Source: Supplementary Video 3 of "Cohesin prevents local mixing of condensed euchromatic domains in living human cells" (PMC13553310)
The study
The authors label histones in living human cells, track single nucleosomes and use super-resolution microscopy to ask how the cohesin complex affects chromatin motion and organization.

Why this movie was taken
It illustrates sorting of single-nucleosome tracks by mobility. One living HCT116 (human colon cancer) cell expresses H2B-HaloTag; no depletion treatment is stated for this cell. A sparse fraction of H2B is dye-labelled, so white dots are taken as single nucleosomes. The caption names the dye TMR, but the text says this classification used photoactivatable PA-JF646 with constant weak 405 nm light; which applies is unsure. Oblique (thin-layer) illumination, single panel. Circles mark tracked dots by class from a Richardson–Lucy algorithm: orange (may look reddish) superfast, yellow fast, green slow, blue superslow. Only tracks longer than 11 consecutive frames (0.5 s) are classified, so some dots have no circle. Superfast does not mean free histone. Dashed yellow line: nuclear region. Recorded at 50 ms per frame; printed clock 0.00 to 149.60 s; many file frames are repeats. Scale bar 5 µm.

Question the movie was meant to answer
How do individual nucleosomes move, and where in the nucleus do the different mobility classes lie?

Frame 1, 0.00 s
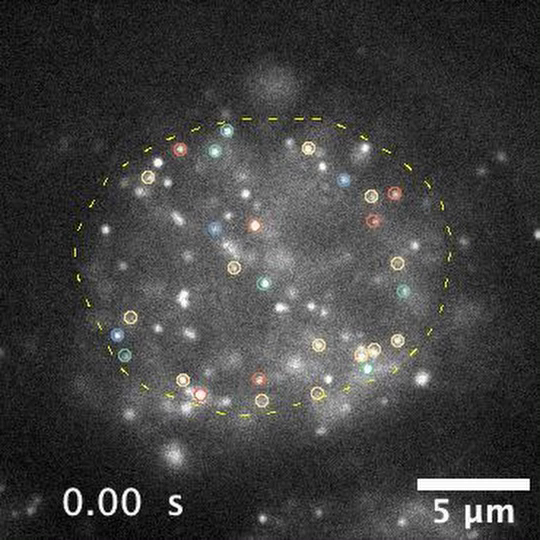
In this interphase-looking nucleus, chromatin is a crowded polymer: about 147 base pairs of DNA wrap each histone octamer into a nucleosome, and nucleosomes fold into irregular domains. Thermal forces jostle each nucleosome, while its neighbours and its attachments limit how far it can go. In other work, heterochromatin, packed mainly at the nuclear lamina and around nucleoli, moves less than open euchromatin. Cohesin, a ring-shaped ATPase, extrudes loops and holds sister chromatids together, so it could also restrain local motion. Here H2B-HaloTag, dye-labelled on only a few copies, lets separate dots be followed as single nucleosomes to ask how freely each moves and where.

The nucleus, roughly 16 by 13 µm, holds dozens of scattered dots, as expected for sparse labelling of chromatin throughout it. Of those classified, about a dozen are fast, around six each superfast and slow, and three superslow. Neighbouring nucleosomes can differ: a slow one sits beside fast ones near the lower edge, and both superfast and superslow ones occur in the interior and close to the rim. So mobility probably varies locally as well as with depth, but these few dots cannot establish a pattern. Motion itself is not yet visible; each class summarises a whole track. Dots outside the nuclear outline are unclassified and may be stray dye.

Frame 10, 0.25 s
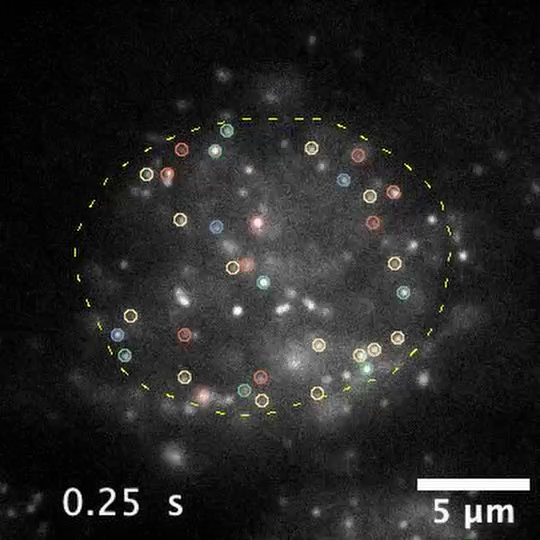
Over a quarter of a second, the nucleosomes jitter around their places but do not travel, as expected for beads on a constrained polymer driven by thermal forces. All the nucleosomes tracked at the start can still be matched, and none seems to have shifted by more than about 0.2 µm, with no shared direction that would suggest the whole nucleus drifted. Several superfast and fast ones moved 0.1 to 0.17 µm, whereas most slow ones and two of three superslow ones barely moved. The overlap is real, though: some fast ones end almost where they began, while an interior superslow one shifted by roughly 0.1 µm. A single displacement is a random draw, so mobility shows only over a whole track.

Six more tracks are now classified, four of them superfast, in both the interior and periphery. This probably reflects dyes switching on or entering focus, or tracking beginning, rather than chromatin loosening.

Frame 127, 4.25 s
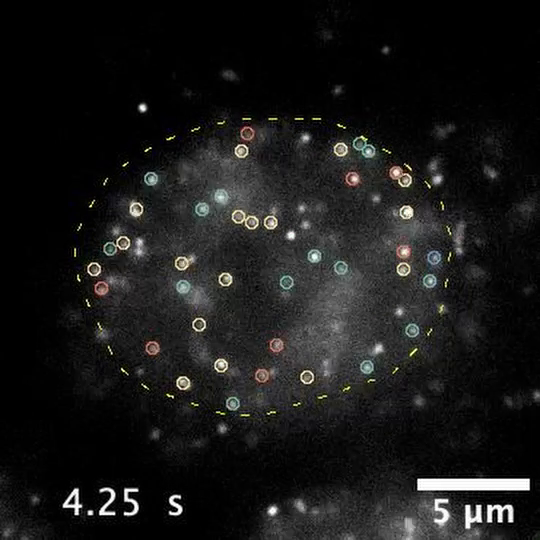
Individual nucleosomes keep wandering within small territories, the behaviour of sites tied into a continuous chromatin fibre and hemmed in by neighbours. Near the lower rim, three can apparently be followed through all four seconds. A slow one ends within about 0.1 µm of where it began, a superfast one strays by perhaps a quarter of a micrometre yet finishes near its start, and a fast one ends about 0.3 µm away. Superfast therefore seems to mean livelier motion on a leash, not escape from chromatin, as a free histone would leave such a spot almost at once.

Most other nucleosomes from the start are no longer marked and new ones have appeared, probably because dyes bleach, blink or leave focus. The sample is now about 17 fast, 14 slow, 8 superfast and one superslow. With this turnover, more slow tracks need not mean stiffer chromatin. Slow nucleosomes lie both centrally and along the rim, the one superslow by the rim, so depth alone does not set mobility.

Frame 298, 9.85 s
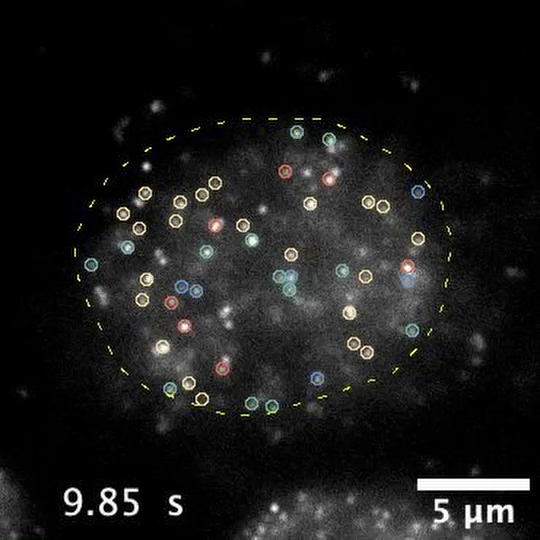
Chromatin is holding some sites almost still while others nearby keep moving, so constraint appears to be set locally. A superslow nucleosome in the left interior can apparently be followed from about 5 s to 9.85 s within roughly 0.1 µm. Slow ones in the centre and near the lower-right rim stay about as close to where they were at 4.25 s. Toward the right side, a superfast nucleosome hovers within a few tenths of a micrometre for about 3 s, and now lies only about 0.5 µm from a superslow one. Such contrast could reflect differences in packing, cohesin or other tethers, which this movie cannot separate.

Beside the left superslow site, a nucleosome is first slow, then superslow, then unmarked, then superslow again: probably one blinking dye split into separate tracks, or two nucleosomes in one domain.

Superslow nucleosomes now number six, including three well inside the nucleus, where two slow ones flank the central one. Low mobility is therefore not confined to the rim. Class numbers fluctuate throughout, which fits changing sampling better than chromatin stiffening.

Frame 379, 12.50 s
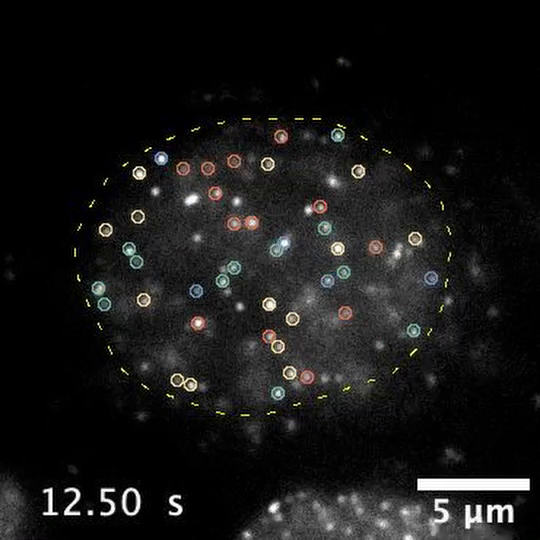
Chromatin constraint looks patchy in this interval. Six superfast nucleosomes now share about 3 µm of the upper-left interior, where most marked ones were fast at 9.85 s. One apparently strays about half a micrometre within a second, while others hover within about 0.2 µm. This may be looser, euchromatin-like packing, but turnover of tracks could also create it by chance. A superslow nucleosome holds still at the rim only about 1 µm away.

Elsewhere, the left-interior superslow site stays put within about 0.1 µm throughout, and another in the right interior holds for nearly 2 s beside a slow neighbour. Such sites are probably in compact or tethered chromatin.

The lower-right rim qualifies the earlier continuity: the slow nucleosome there gives way to a superfast track at nearly the same spot, then a slow one returns. Either neighbours differ, or one nucleosome's mobility estimate varies between short tracks. The rise in superfast tracks from 7 to 13 therefore need not mean loosening across the nucleus.

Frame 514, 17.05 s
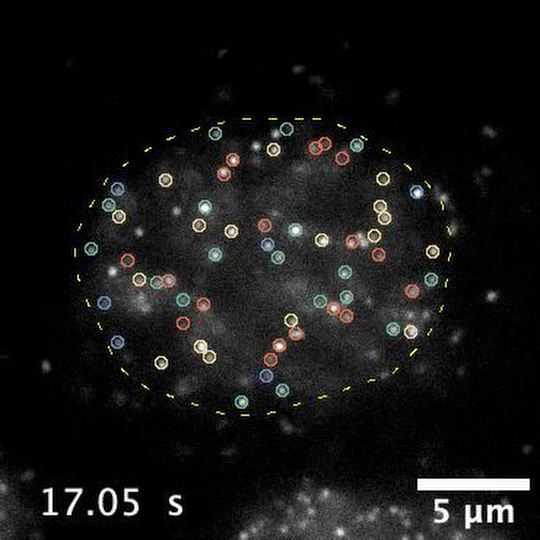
Chromatin is sustaining strong contrasts in mobility over short distances. In the right interior, a slow nucleosome stays within about 0.1 µm for the whole 4.5 s, while a superfast signal about 2 µm away keeps returning to within 0.2–0.3 µm of one spot. If it is the same nucleosome, it is lively yet still tethered, perhaps in a less packed stretch of fibre. In the centre, superslow, slow and superfast ones lie within about a micrometre.

The right-rim site is superslow, goes unmarked, then returns as slow at nearly the same spot, probably the same or a neighbouring nucleosome in one constrained domain.

Four of six superslow nucleosomes now line the rim, two on the left holding still for roughly 2–3 s. This fits lamina-associated heterochromatin, though the sample is small and superfast ones also occur near the rim.

The upper-left superfast group has largely dispersed, weakening its reading as a stable loose domain. Superfast tracks number 18, but remain about 30% of those classified, so there is no sign of overall loosening.

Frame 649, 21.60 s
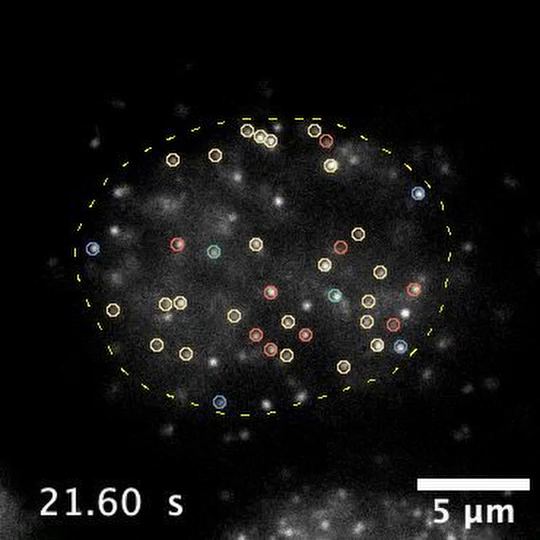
Chromatin keeps individual sites leashed for seconds, each with its own freedom of movement. Left of centre, a slow nucleosome holds within about 0.1 µm throughout. About 1.7 µm away, a superfast one, apparently the same for the last 2.4 s, stays within roughly 0.2 µm. A central fast one also hovers near one spot for most of the interval, so all three behave like parts of a constrained polymer.

The tightest sites now favour the edge: all four superslow nucleosomes line the rim. The upper-right one stays within 0.1 µm for 4.5 s, while the left-rim site changes from slow to superslow in place. Lamina tethering or compact heterochromatin could explain this, but an interior superslow site was marked until shortly before.

Superfast tracks recur in the lower centre, perhaps in a looser region. Slow tracks fall from 18 to 2 as classified tracks drop from about 60 to 38. Superfast ones also halve, to 9, so dye and track turnover is likelier than general loosening.

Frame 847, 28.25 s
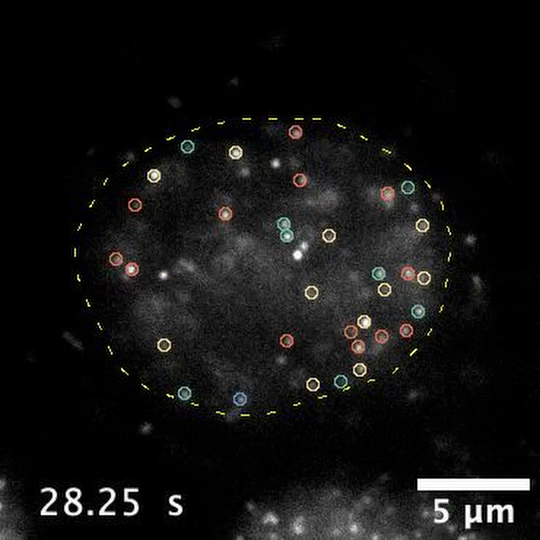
Chromatin is again holding its most constrained sites near the nuclear edge. Superslow nucleosomes recur mostly along the rim, where 12 of the 15 superslow tracks in this interval lie within 1 µm of the edge. The upper-right one holds within about 0.1 µm for another 3 s before its marker disappears, and the only one left at 28.25 s, at the bottom rim, has stayed put for about 3 s. At least three slow rim sites also hold for 3.5–4.5 s. Lamina attachment or compact heterochromatin probably explains this, though a superslow nucleosome appears briefly in the right interior.

Superfast nucleosomes also remain leashed: one in the upper interior keeps returning to nearly the same spot over more than 2 s. Four now share the lower-right interior, two apparently persisting for a second, with a slow nucleosome at the adjacent rim.

A central site is fast, then slow in place, so mobility estimates can change between tracks, or neighbouring nucleosomes are alternating. Slow tracks recover from 2 to 8 while superfast ones rise from 9 to 13, supporting changing sampling over nucleus-wide loosening.

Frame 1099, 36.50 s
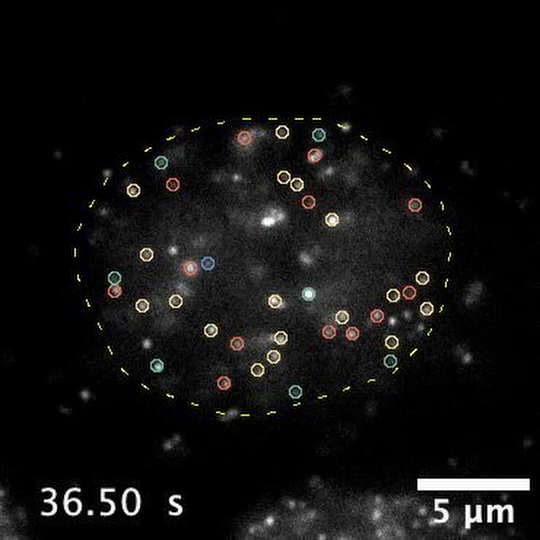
Chromatin keeps interior sites, not only those at the nuclear edge, tightly restrained. A superslow nucleosome in the left interior stays within about 0.1 µm for the last 2.6 s, and is the only one left at 36.50 s. About 1.6 µm away, a superfast one, apparently one molecule, hovers within about 0.2 µm of its own spot from 32.50 to 35.20 s; at 36.50 s another superfast one lies only about 0.7 µm from the superslow site. Earlier, two left-interior superslow sites coexist with three near the rim. Across the interval, 10 of 16 superslow tracks lie within 1 µm of the outline, a band holding about a quarter of the nuclear area. The edge preference is therefore clear but not exclusive: lamina attachment could explain it, while local compaction or tethers probably restrain interior sites too. Six of seven slow nucleosomes now lie toward the periphery.

Superfast tracks recur in the lower-right interior, thinning out and then returning, which may mark a looser region. At the adjacent rim, one site goes from superslow to slow without moving.

Near the centre, fast gives way to slow, which disappears and returns within about 0.3 µm. Superfast tracks remain at 13, giving no sign of general loosening.

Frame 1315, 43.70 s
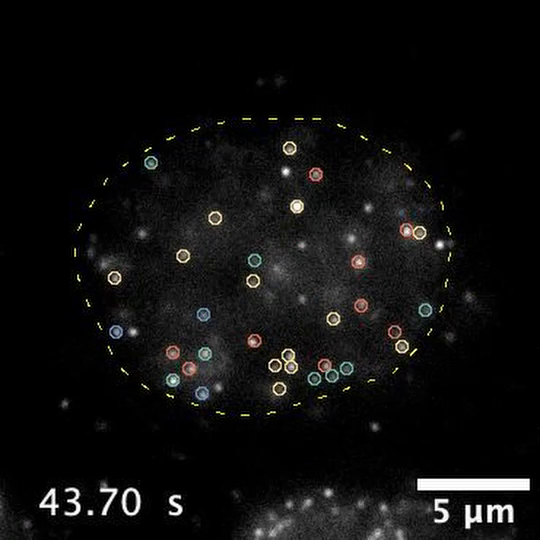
Chromatin along the lower rim is holding several neighbouring sites almost still at once. From 38.90 s, five or six nucleosomes there are slow, some turning superslow later; two in the middle of the row keep within about 0.1 µm until 42.65 s, and one further right does so until 43.70 s, nearly 5 s in all. Such shared constraint fits lamina-attached or compact heterochromatin, with neighbours restrained together. A left-rim superslow site likewise holds for over 2 s.

The interior shows similar restraint. Several slow sites appear around the centre at 40–41 s, one of them recurring in place at 43.70 s, and superslow signals recur at a few spots in the left interior. Across the interval, about half of the slow tracks (21 of 43) lie within 1 µm of the rim, while superslow ones divide between the rim and two areas either side of the nuclear centre. Edge and deep restraint therefore coexist rather than replacing each other.

Superfast nucleosomes stay leashed too: one in the right interior keeps within about 0.3 µm of its spot for 2.4 s, while near the lower left another lies about 1 µm from a stationary slow one. Superfast tracks fall to 9, but total tracks fall too, so nucleus-wide stiffening is not indicated.

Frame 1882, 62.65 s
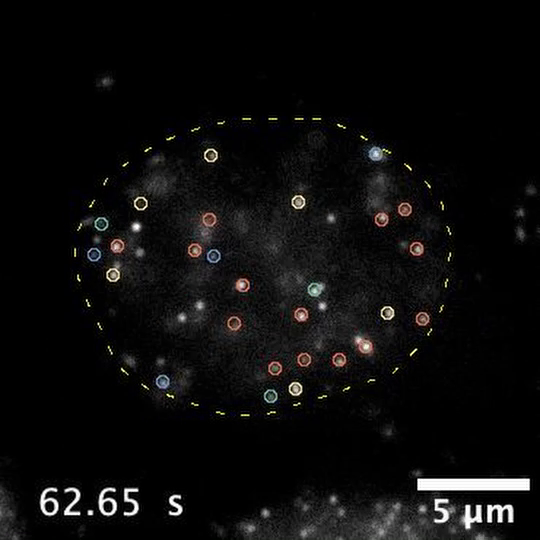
Chromatin keeps the same bias in where it restrains sites, although no neighbourhood holds one mobility class without exception. Slow and superslow tracks make up just over half of those within 1 µm of the rim and about 45% in two areas flanking the nuclear centre, but only about 17% elsewhere, where superfast ones are commonest. A lower-right interior site is slow at 53.30, 56.50 and 59.45 s within about 0.1 µm, and a bottom-rim site does the same from 56.50 to 62.65 s. Each is probably one tethered nucleosome or neighbours in one compact domain.

Exceptions are local. Along the lower-right rim, the row of slow sites gives way to fast ones by 46.90 s. Two superslow sites appear there at 56.50 s, close to superfast ones, so the stretch is not uniformly restrained. In the left-centre, five slow or superslow nucleosomes lie within about 4 µm at 59.45 s, so strong restraint again reaches the interior. Superfast ones surround that area at 62.65 s, one under 1 µm from a superslow site.

Superfast tracks jump from 8 of about 35 to 14 of 27 within the last 3 s, while superslow ones stay at four. Such an abrupt shift in a small sample is likelier turnover than nucleus-wide loosening.

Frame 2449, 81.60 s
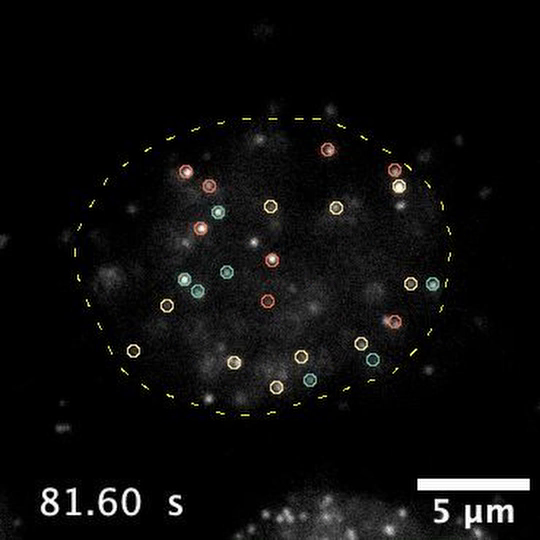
Chromatin keeps several left-interior sites restrained for seconds, extending the earlier evidence that strong restraint is not confined to the rim. Two slow nucleosomes about 1.5 µm apart each recur within about 0.1 µm at 75.20 and 78.40 s, and one is there again at 81.60 s. Nearby, superslow gives way to slow within about 0.2 µm, close to a slow site seen at 69.05 s. This suggests a compact or tethered domain, though breaks in marking leave molecular identity uncertain.

Contrasts remain local: an upper-left slow site recurs in place over the last 3 s, with superfast nucleosomes about 1 µm away. Even fast ones look anchored: two near the lower-right rim recur within about 0.15 µm between 69.05 and 72.00 s.

Superfast tracks decline from 14 to 8, while slow ones rise from 3 to about 14, then fall to 7; no superslow track remains at 81.60 s. The excess of superfast tracks at 62.65 s was therefore temporary, and these swings still fit turnover better than nucleus-wide change.

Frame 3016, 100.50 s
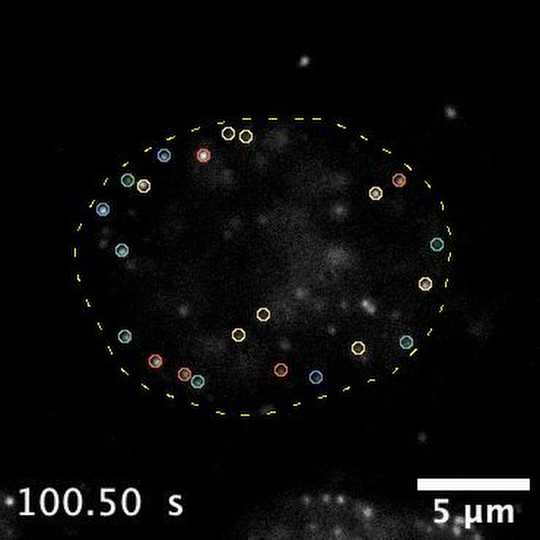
Chromatin is holding one lower-rim site in place for unusually long. A slow nucleosome is marked there within about 0.1 µm almost without a break from 81.60 to 98 s, and a superslow one lies about 0.3 µm away at 100.50 s. This could be one long-lived dye or several neighbours in one compact domain, probably lamina-attached heterochromatin. A bottom-rim superslow site likewise recurs at 84.80 and 88.00 s.

The tightest restraint concentrates at the edge throughout the interval: 22 of 32 superslow tracks lie within 1 µm of the outline. The picture at 100.50 s, with all three superslow nucleosomes and five of six slow ones close to the rim, is an extreme case of this bias. Restraint also reaches inside, mainly either side of the centre: a left-interior slow site recurs in place at 91.20 and 94.10 s, four slow nucleosomes lie around the right-centre at 94.10 s, and both superslow ones at 97.30 s are central. Superfast ones can approach the rim too, two of them close to a slow one at the lower left.

Classified tracks roughly double, then fall to 22, with superfast ones still about a quarter, so nucleus-wide mobility shows no clear change.

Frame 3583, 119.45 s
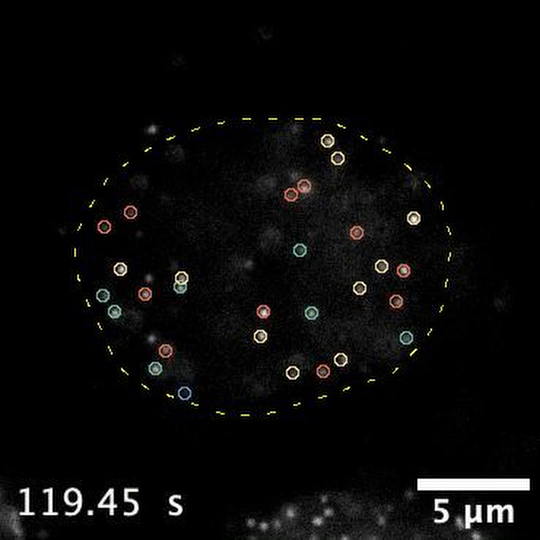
Chromatin is holding one lower-right rim site in place for about as long as the lower-rim site described earlier. It is slow at 100.50 and 103.70 s, superslow from 109.85 to 116.25 s and slow again at 119.45 s, always within about 0.2 µm. At 106.65 s the nearest superslow nucleosome lies about 0.3 µm away, so neighbours in one tethered, probably lamina-associated domain may be sampled in turn. Across the interval, 28 of 44 superslow tracks lie within 1 µm of the rim.

The interior is also strongly restrained. At 113.05 s, four slow and one superslow nucleosome lie within about 3 µm near the centre, with a superfast one about 1 µm from the group. One of these slow sites recurs within 0.1 µm through 119.45 s, although the group has thinned, and a left-centre slow site recurs from 109.85 to 116.25 s. These may be compact or tethered domains away from the lamina.

Superfast tracks avoid these places. They make up about 5% of tracks within 1 µm of the rim and almost none in the restrained areas either side of the centre, against about 40% elsewhere, as expected if looser, euchromatin-like chromatin fills the zone between. They end at 11 of 29, against 5 of 22 at the start, so turnover remains likelier than nucleus-wide loosening.

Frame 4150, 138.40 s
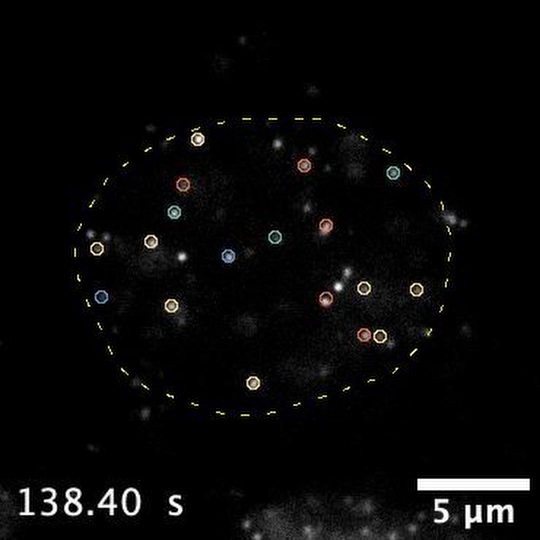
Chromatin is restraining sites at the rim and in the interior, with several rim sites recurring in place. The lower-right rim site continues from slow to superslow by 125.60 s. At the left rim, one superslow site recurs from 122.65 to 128.80 s, while another about 1.3 µm away is slow at 119.45 s and superslow at 135.20 and 138.40 s, within about 0.1 µm. At 125.60 s five of six superslow nucleosomes lie peripherally, supporting an edge tendency, probably from lamina-associated heterochromatin.

Inside, a right-centre site is superslow at 125.60 s, part of a row of three slow nucleosomes spanning 0.9 µm at 128.80 s, then nearly in place and superslow at 132.00 s. This fits several nucleosomes in one compact or tethered domain. By 138.40 s it is unmarked, with a superfast one within a micrometre. At the left-centre, slow and superfast ones come within 0.4 µm at 122.65 s, so constraint differs even at close range.

Superfast tracks fall from 11 of 29 to 5 of 18, giving no sign of general loosening.

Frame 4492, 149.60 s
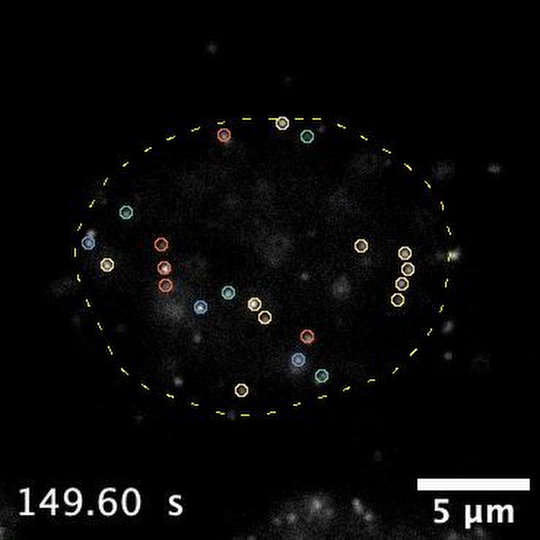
Chromatin ends the recording as it began: sites are held locally, with the tightest still favouring the edge, where 7 of the last 11 superslow tracks lie within 1 µm of the outline. The left-rim site turns from superslow to slow at about 139 s and stays slow until nearly 145 s within about 0.2 µm, probably through tethering or compact heterochromatin. Its link to the slow site first noted there almost 25 s earlier is weak, because about 13 s passed with nothing marked and other restrained nucleosomes crowd the rim. At 144.00 s six slow and superslow nucleosomes lie along the left and lower rim, and one bottom site recurs until 145.85 s, though superfast and fast ones sit among them.

Inside, a superslow nucleosome at 142.10 s has two superfast neighbours within about a micrometre, and two of the three final superslow ones are away from the rim. Three superfast ones share under 2 µm on the left. A central fast pair keeps its 0.7 µm spacing, each within about 0.1 µm over the last 2 s, so fast sites are leashed too.

Superfast tracks finish at 5 of 22, close to the opening proportion, suggesting no lasting nucleus-wide change.

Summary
Chromatin behaves here as a constrained polymer. Thermal forces jostle each nucleosome, while the continuous DNA fibre, packing, and probably lamina attachments or cohesin keep it local. Within 0.25 s, marked nucleosomes shift by no more than about 0.2 µm without shared drift. From 0.27 to 3.2 s, a 12-fold longer interval, mean squared displacement of superfast nucleosomes grows only about 3-fold, reaching an r.m.s. of about 0.23 µm; superslow ones reach only about 0.07 µm. Even superfast nucleosomes are therefore leashed, although the differences between classes follow partly from how they are defined.

Single moments look patchy and changeable, but tracks accumulated over 150 s give a stable map: a thin restrained band along the rim, two restrained areas either side of the nuclear centre, and a livelier zone between. Classified tracks fall from about 52 per frame at 10–20 s to about 17 at the end. The superfast share varies between about 20 and 36% without a lasting trend, so no nucleus-wide loosening or stiffening is evident.

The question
The movie answers it well for this one cell. Nucleosomes jitter in small territories (0.00–0.25 s, 4.25 s). About 62% of superslow tracks lie within 1 µm of the outline, a band with a quarter of the nuclear area, against 35% of slow, 17% of fast and 11% of superfast tracks; the superslow preference persists from start to finish. This fits lamina-associated heterochromatin and agrees with other human cells, where peripheral chromatin moves less than interior chromatin (PMC6504897). Restraint also concentrates left and right of the centre, where slow and superslow tracks make up over half, against about 18% in the rest of the interior. Position biases class without fixing it: classes mix within a micrometre (9.85, 36.50, 62.65 s). A projected interior site might still touch lamina above or below the focal plane, and no heterochromatin marker identifies the interior areas. Cohesin's role is not tested, as no depletion is stated.

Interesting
First, restrained interior areas persist although individual dyes come and go: maps of restrained tracks from the first and second halves correlate at about 0.8, against about 0 when classes are shuffled. They may be compact heterochromatin or chromatin tethered to a nuclear body. The map is fairly sure; its cause is not. Imaging with lamin B1, nucleolar and H3K9me3 markers could identify them.

Second, a few rim sites stay put unusually long: one at the lower rim is marked almost continuously from 77 to 98 s, and one at the lower right for most of 107–123 s, where it goes from superslow to slow. Stable tethering is likely, but one molecule is not proven. Returns after more than a few seconds unmarked, as at the left rim, are no commoner than chance among crowded rim tracks. Class changes in place are frequent and mostly between adjacent classes, so short-track error or alternating neighbours may explain them. Longer-lived dyes, subsegments of long tracks and fixed-cell controls would separate these.

Third, restrained nucleosomes group: those within about 0.3 µm of an earlier or later restrained one, over a minute apart, are restrained about twice as often as those near freer ones. Yet slow and superfast ones occasionally come within 0.4 µm (122.65 s). Domains of differing compaction may adjoin. Two-colour tracking with super-resolved density and acute RAD21 depletion could test whether packing or cohesin sets this.

